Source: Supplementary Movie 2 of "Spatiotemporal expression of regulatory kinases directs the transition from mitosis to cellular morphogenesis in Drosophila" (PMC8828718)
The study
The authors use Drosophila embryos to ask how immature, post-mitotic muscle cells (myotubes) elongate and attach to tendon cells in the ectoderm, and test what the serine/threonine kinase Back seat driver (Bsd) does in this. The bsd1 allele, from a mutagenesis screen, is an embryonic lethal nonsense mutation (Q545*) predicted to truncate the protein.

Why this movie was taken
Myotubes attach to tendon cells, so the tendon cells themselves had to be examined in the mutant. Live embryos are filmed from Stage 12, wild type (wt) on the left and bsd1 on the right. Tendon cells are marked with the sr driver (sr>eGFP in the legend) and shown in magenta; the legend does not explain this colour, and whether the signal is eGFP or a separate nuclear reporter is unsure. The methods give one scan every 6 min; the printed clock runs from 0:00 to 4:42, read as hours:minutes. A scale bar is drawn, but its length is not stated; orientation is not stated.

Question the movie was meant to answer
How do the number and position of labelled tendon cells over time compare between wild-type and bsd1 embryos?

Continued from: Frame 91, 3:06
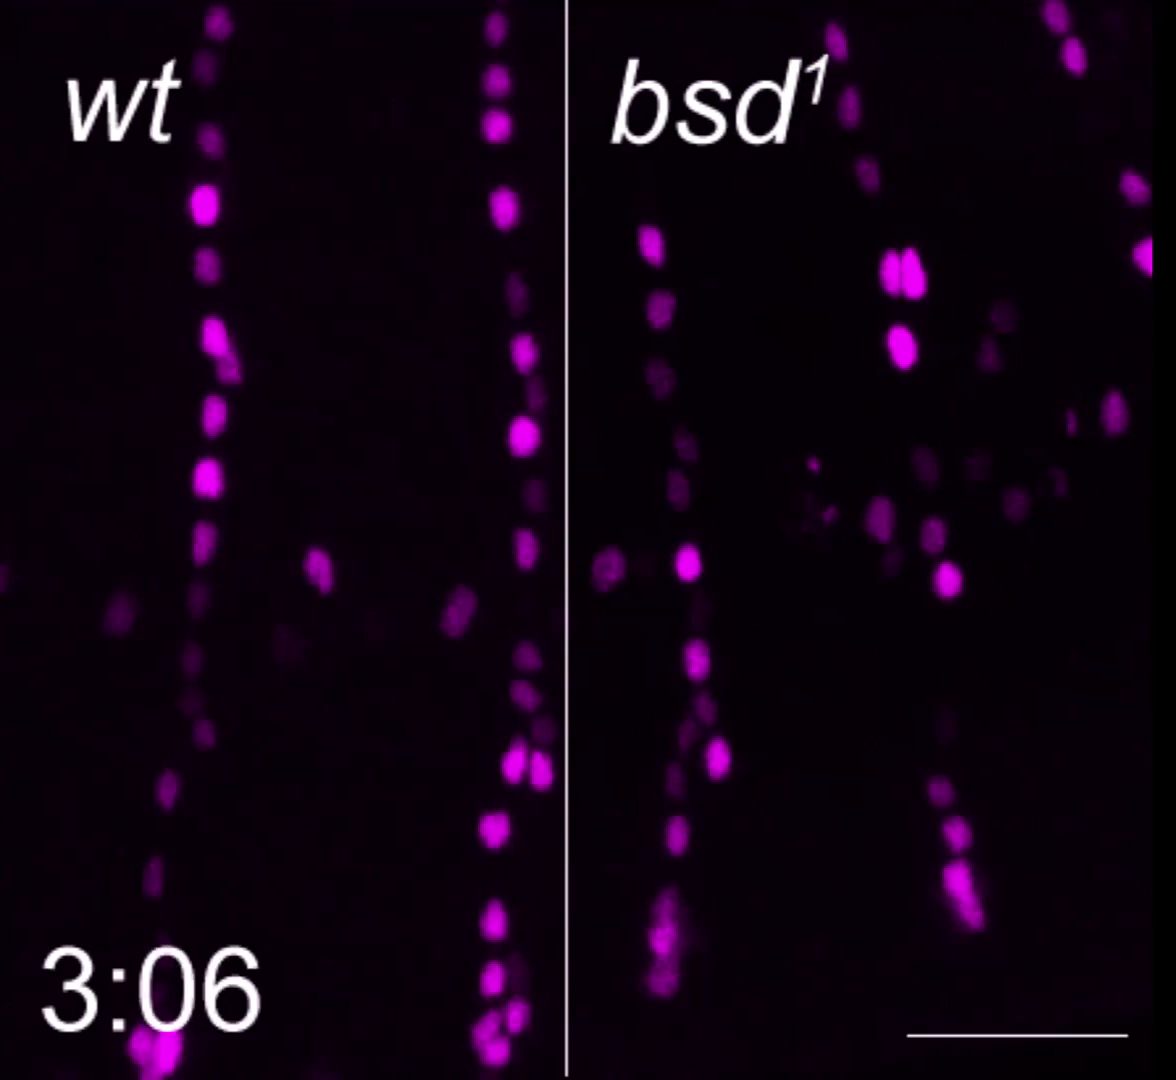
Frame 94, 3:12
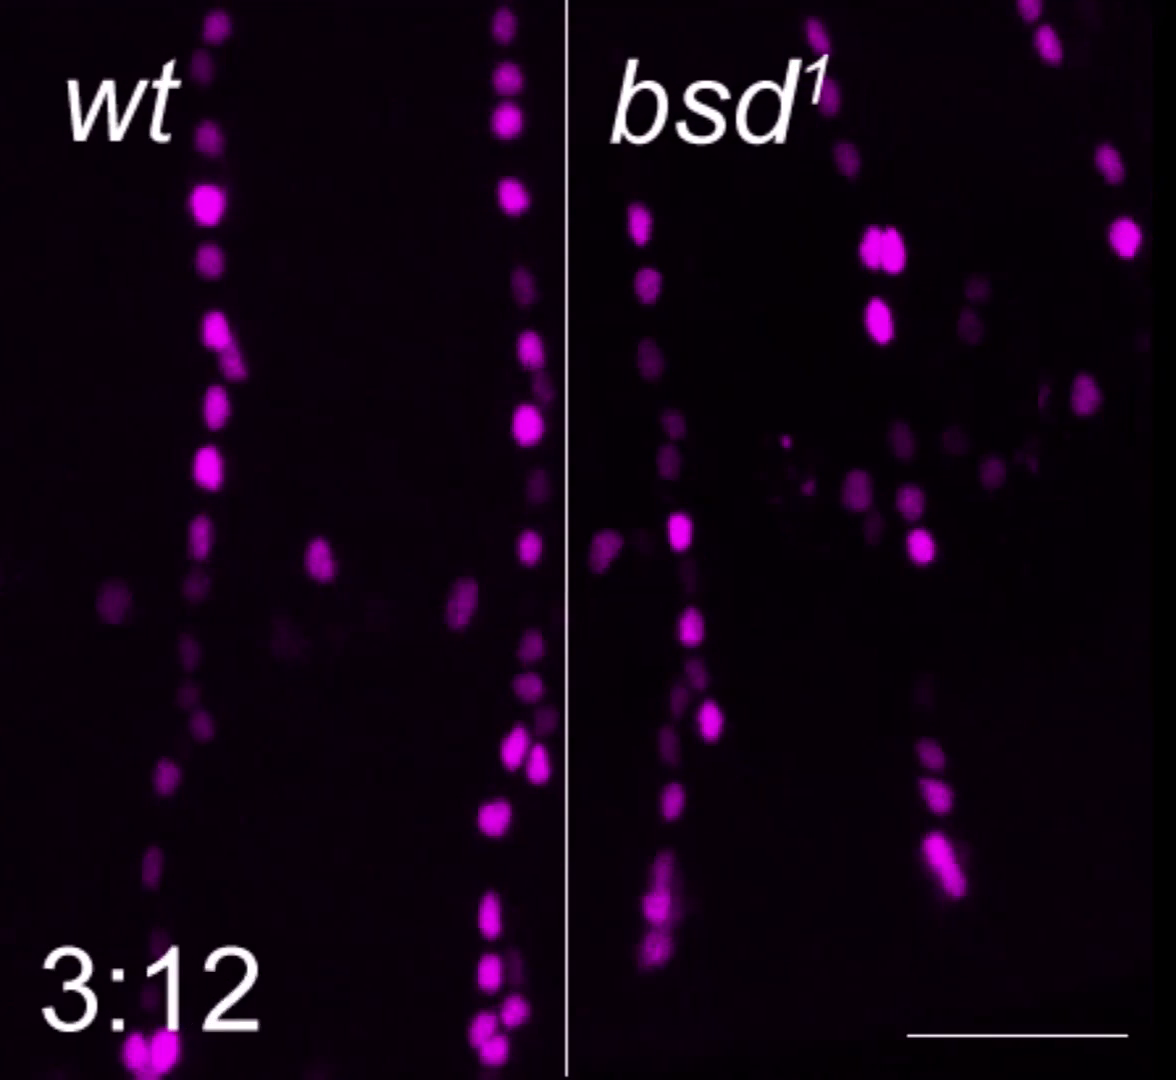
The bsd1 ectoderm moves as a connected sheet in this single scan, carrying its tendon cells without reordering them or visibly adding any. The upper cells of the middle file barely rise while its lower cells climb several times farther, so the file shortens by a few percent, and the first two files also draw closer together. A slight roll or tilt of the curved embryo probably explains this better than active tendon-cell movement, although tissue contraction is possible. It also tempers my 3:06 reading, since part of that apparent lengthening could have been changing viewing angle rather than growth or stretch. The strong cell now fully visible in the third mutant file was carried into view, not newly specified.

Wild-type cells shift less, mostly in the middle of the files, and their number and pattern hold.

The tiny mutant bodies travel with neighbouring cells, and the one beside the third file thins and dims, still consistent with debris being cleared, though a focus change could contribute.

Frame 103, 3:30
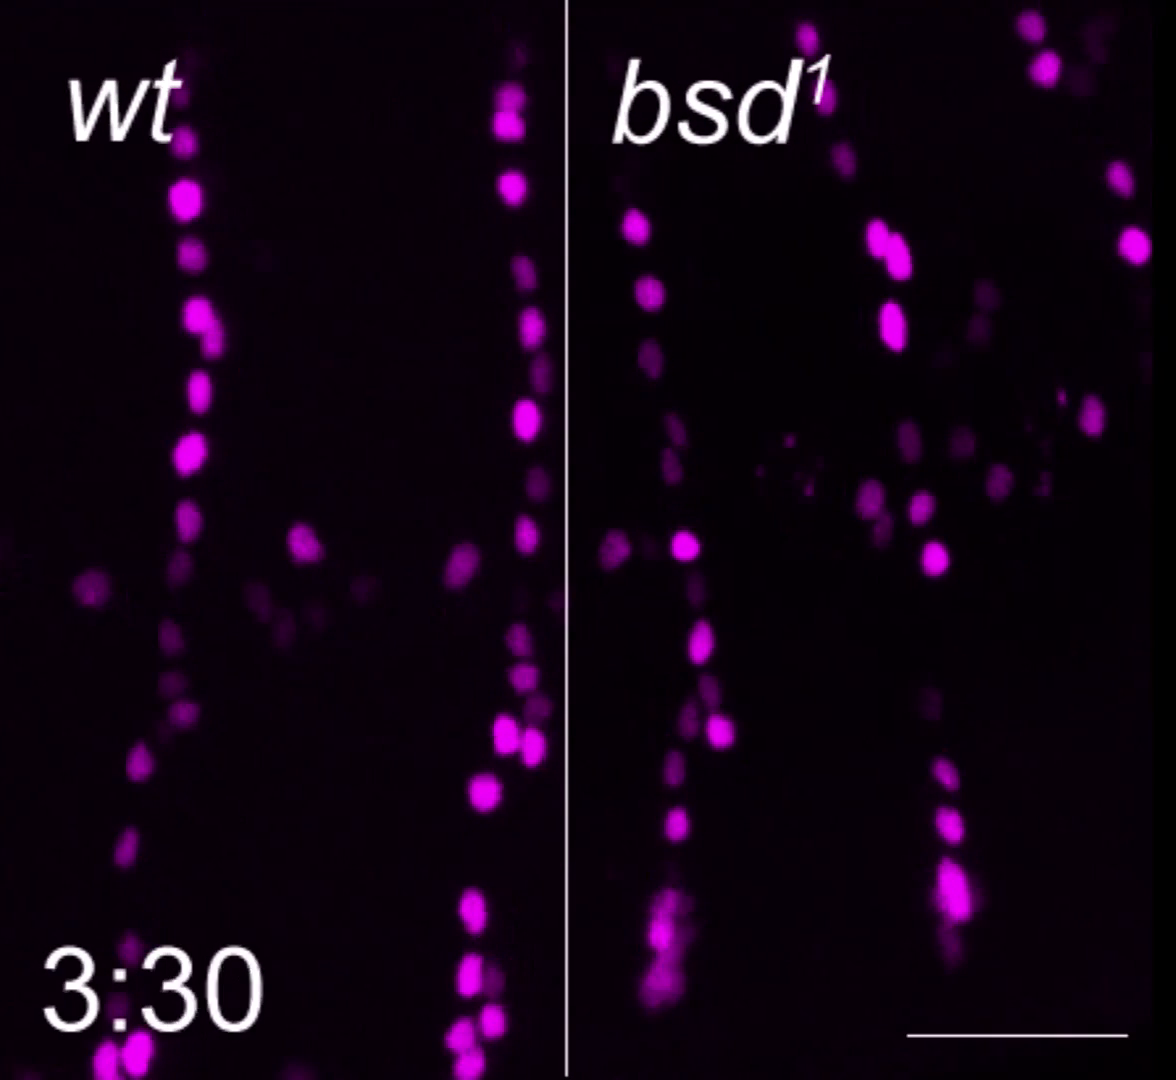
The wild-type ectoderm is now revealing more of its intersegmental tendon pattern. Several faint sr-positive cells form a loose group between the files, where one or two were barely detectable before, resembling the group already visible in bsd1. So the mutant's extra-looking intersegmental cells probably reflect reporter timing or depth, and my "two positions" between files was too simple.

In bsd1, the lower file ends move back downward, mainly by 3:18, largely undoing the 3:12 shortening. That reversal favours rolling or transient tissue movement over sustained contraction. Their tips blur and broaden, and a dim body appears below the middle file's tip; overlapping cells on a curving surface could explain this without new tendon cells. In wild type, the uppermost cells crowd together and dim while lower gaps widen, again suggesting changing tilt or uneven tissue strain.

The mutant body beside the third file becomes compact and bright, so its earlier dimming was not steady clearance; the group near the first file does fade.

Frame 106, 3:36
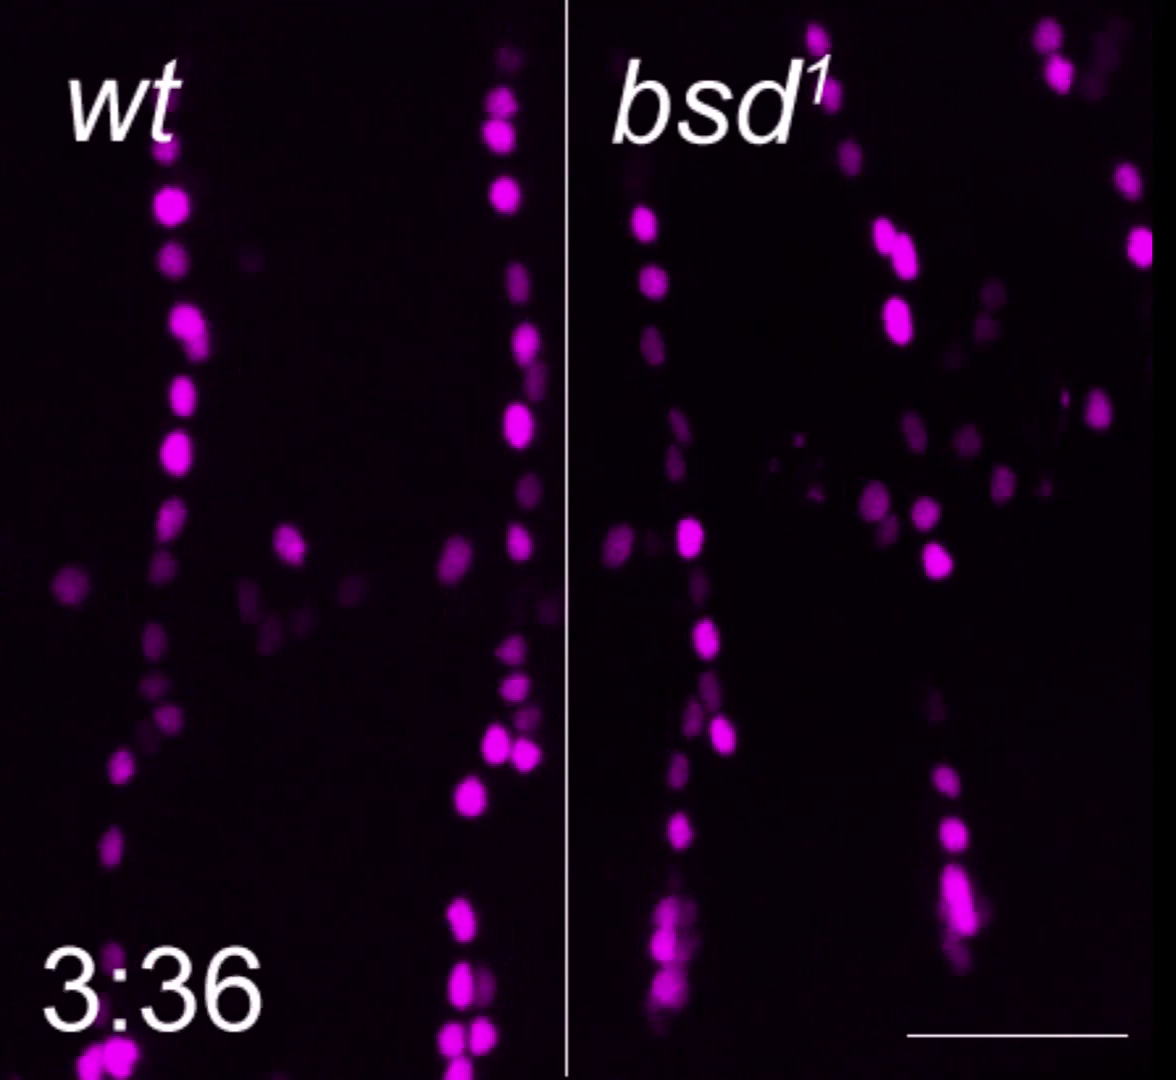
The ectoderm of both embryos is mostly being carried and gently strained in this scan, and its tendon pattern holds. In wild type, both files shift together without reordering, and the two uppermost cells crowded at 3:30 in the second file separate again. That reversal favours a passing tilt or brief tissue movement over lasting compaction.

In bsd1, cells in the middle of the first file rise slightly while those below descend, opening the spacing there by roughly 5%. Its blurred lower tip resolves into at least three stacked bodies, supporting overlapping tendon cells rather than one enlarged cell or a new division.

A very faint wild-type cell beside the upper first file, barely detectable before, becomes clearer. Two dim cells lie in a similar place beside the upper middle bsd1 file, but those were among the mutant's brighter cells at 0:00 and had faded by about 2:00, so they may not be equivalent. A still weaker bsd1 cell just below them, which is also only now gaining signal, is the better match and suggests another late-reporting tendon position shared by both genotypes. The tiny mutant bodies mostly dim, but their brightness has fluctuated before, so clearance remains uncertain.

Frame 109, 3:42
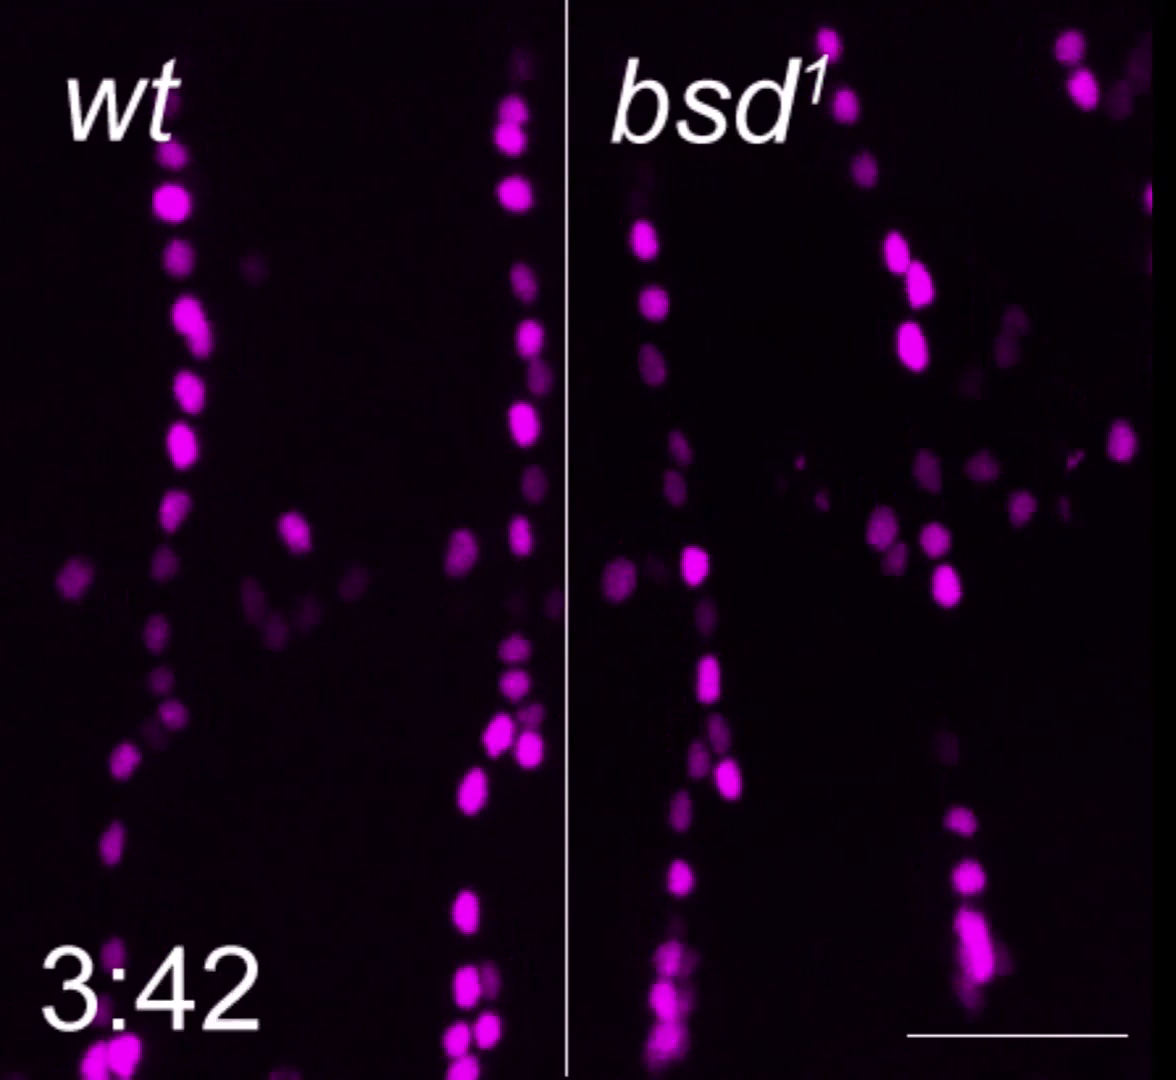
The bsd1 ectoderm expands as a connected sheet in this scan, carrying its tendon cells without reordering or visible division. In the first two files the upper cells descend only slightly and the lower cells two to several times farther, so each file lengthens by about 4–5%. The first file opens most just below its beside-file cell, and the touching bright pair in the middle file pulls apart. Files also move apart, reversing the approach seen at 3:12. Widening along both axes is hard to explain by a simple roll alone; relaxing or stretching epithelium probably contributes. Two strong third-file cells are carried almost out of view, not lost.

Wild-type tendon cells barely shift, and the faint intersegmental group persists, so its pattern is stable.

The tiny mutant body beside the third file slips downward past its full-sized neighbour and becomes a small doublet. This independent movement again suggests mobile debris, possibly inside an unlabelled phagocyte, rather than a tendon cell.

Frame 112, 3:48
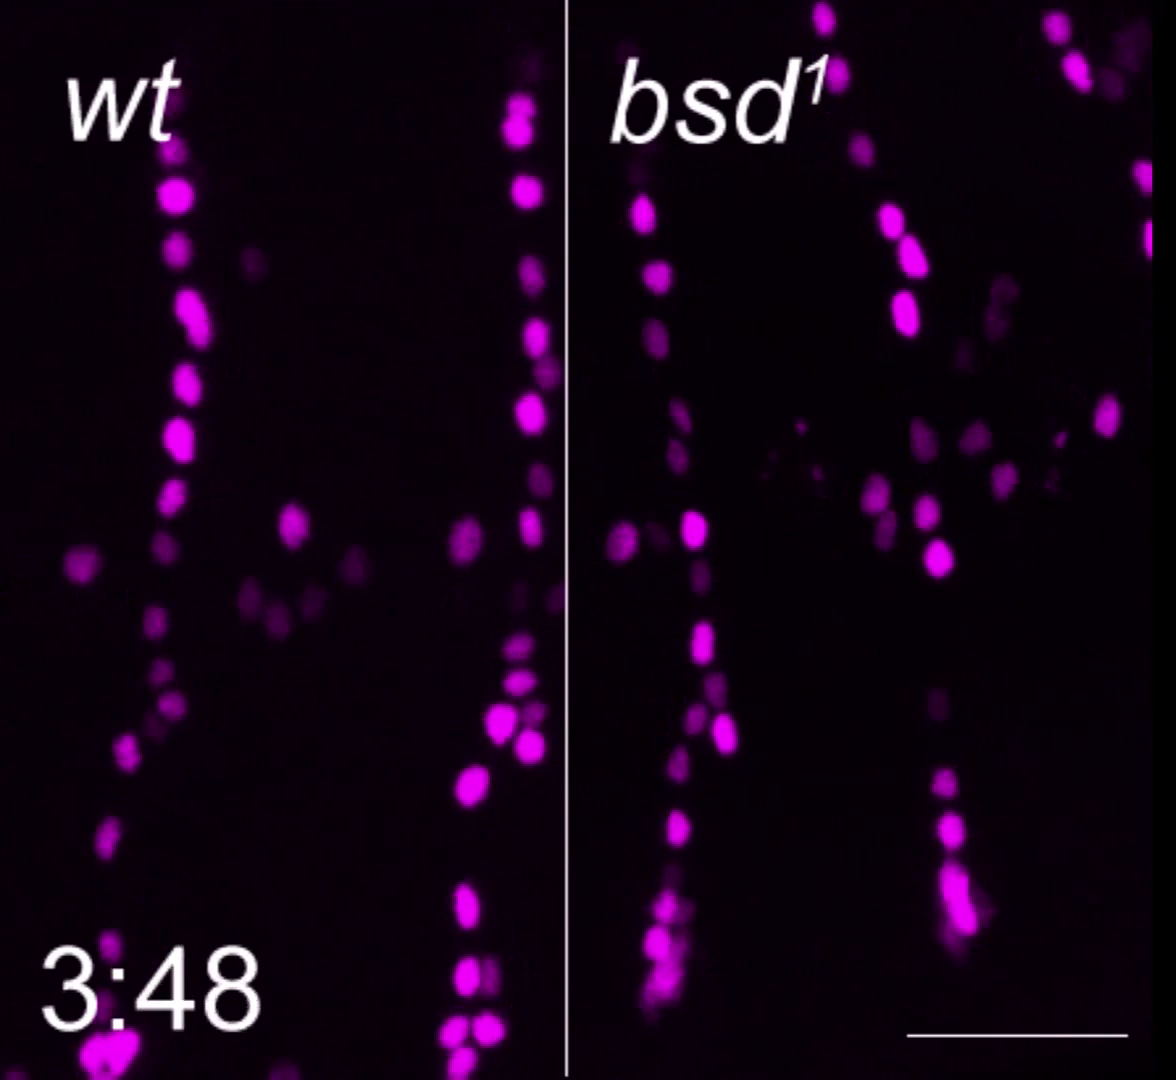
The bsd1 ectoderm recoils as a connected sheet in this scan, reversing most of the expansion seen at 3:42. Every labelled tendon cell is carried upward in order. In the first file the lower cells travel about twice as far as the upper ones, so the file shortens by roughly 4%, and the neighbouring files draw closer to it. The two strong third-file cells return to view, confirming that they had only been displaced.

A reversal within one scan corrects my 3:42 emphasis on lasting stretch: most of that lengthening was probably a transient tilt or shift of the embryo, or elastic epithelium relaxing after brief strain. Tendon-cell migration is unlikely, because neighbours keep their places.

Wild-type cells shift only slightly, and the tendon pattern holds in both genotypes without visible division or new cells. The small doublet beside the third mutant file becomes a single compact dot and mostly follows its neighbours, so this scan adds no support for a phagocyte carrying it.

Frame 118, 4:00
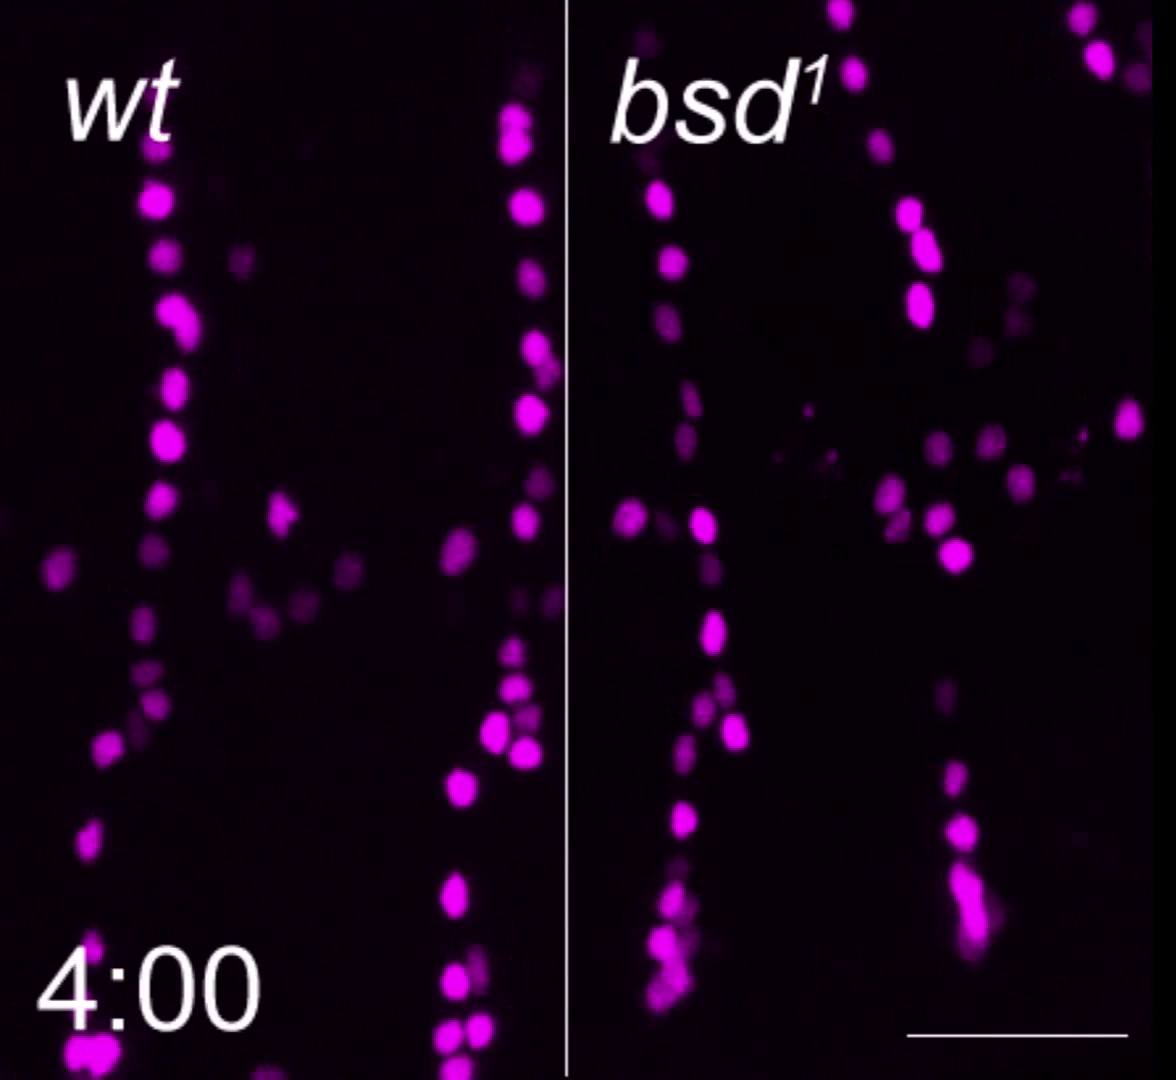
The main tendon pattern is set, but both embryos are still adding late, faint sr-positive cells. In wild type, two more barely detectable cells appear near the cell that emerged beside the upper first file, and the intersegmental cells strengthen; in bsd1, the single cell in the middle file's gap brightens and rounds up, and a very faint pair shows beyond the lower end of that file. Slow reporter build-up in place explains these best, though better focus could help.

Meanwhile the ectoderm moves as a sheet with uneven local strain. Wild-type files drift one way and bsd1 files the other over two scans, again carrying the two strong third-file mutant cells out of view. A rigid shift or roll does not explain everything: the beside-file cell of the first bsd1 file climbs past its strong neighbour, which barely rises, and a gap just above that neighbour opens. In the second wild-type file, upper cells close up while one lower cell moves toward its upper neighbour. Local epithelial shear, or nuclei shifting if the reporter is nuclear, could do this, so my 3:48 claim that neighbours keep their places was too strict.

The blurred mutant tips sharpen into stacked cells, favouring focus over new tendon cells there. One wild-type intersegmental cell becomes lobed, but does not divide.

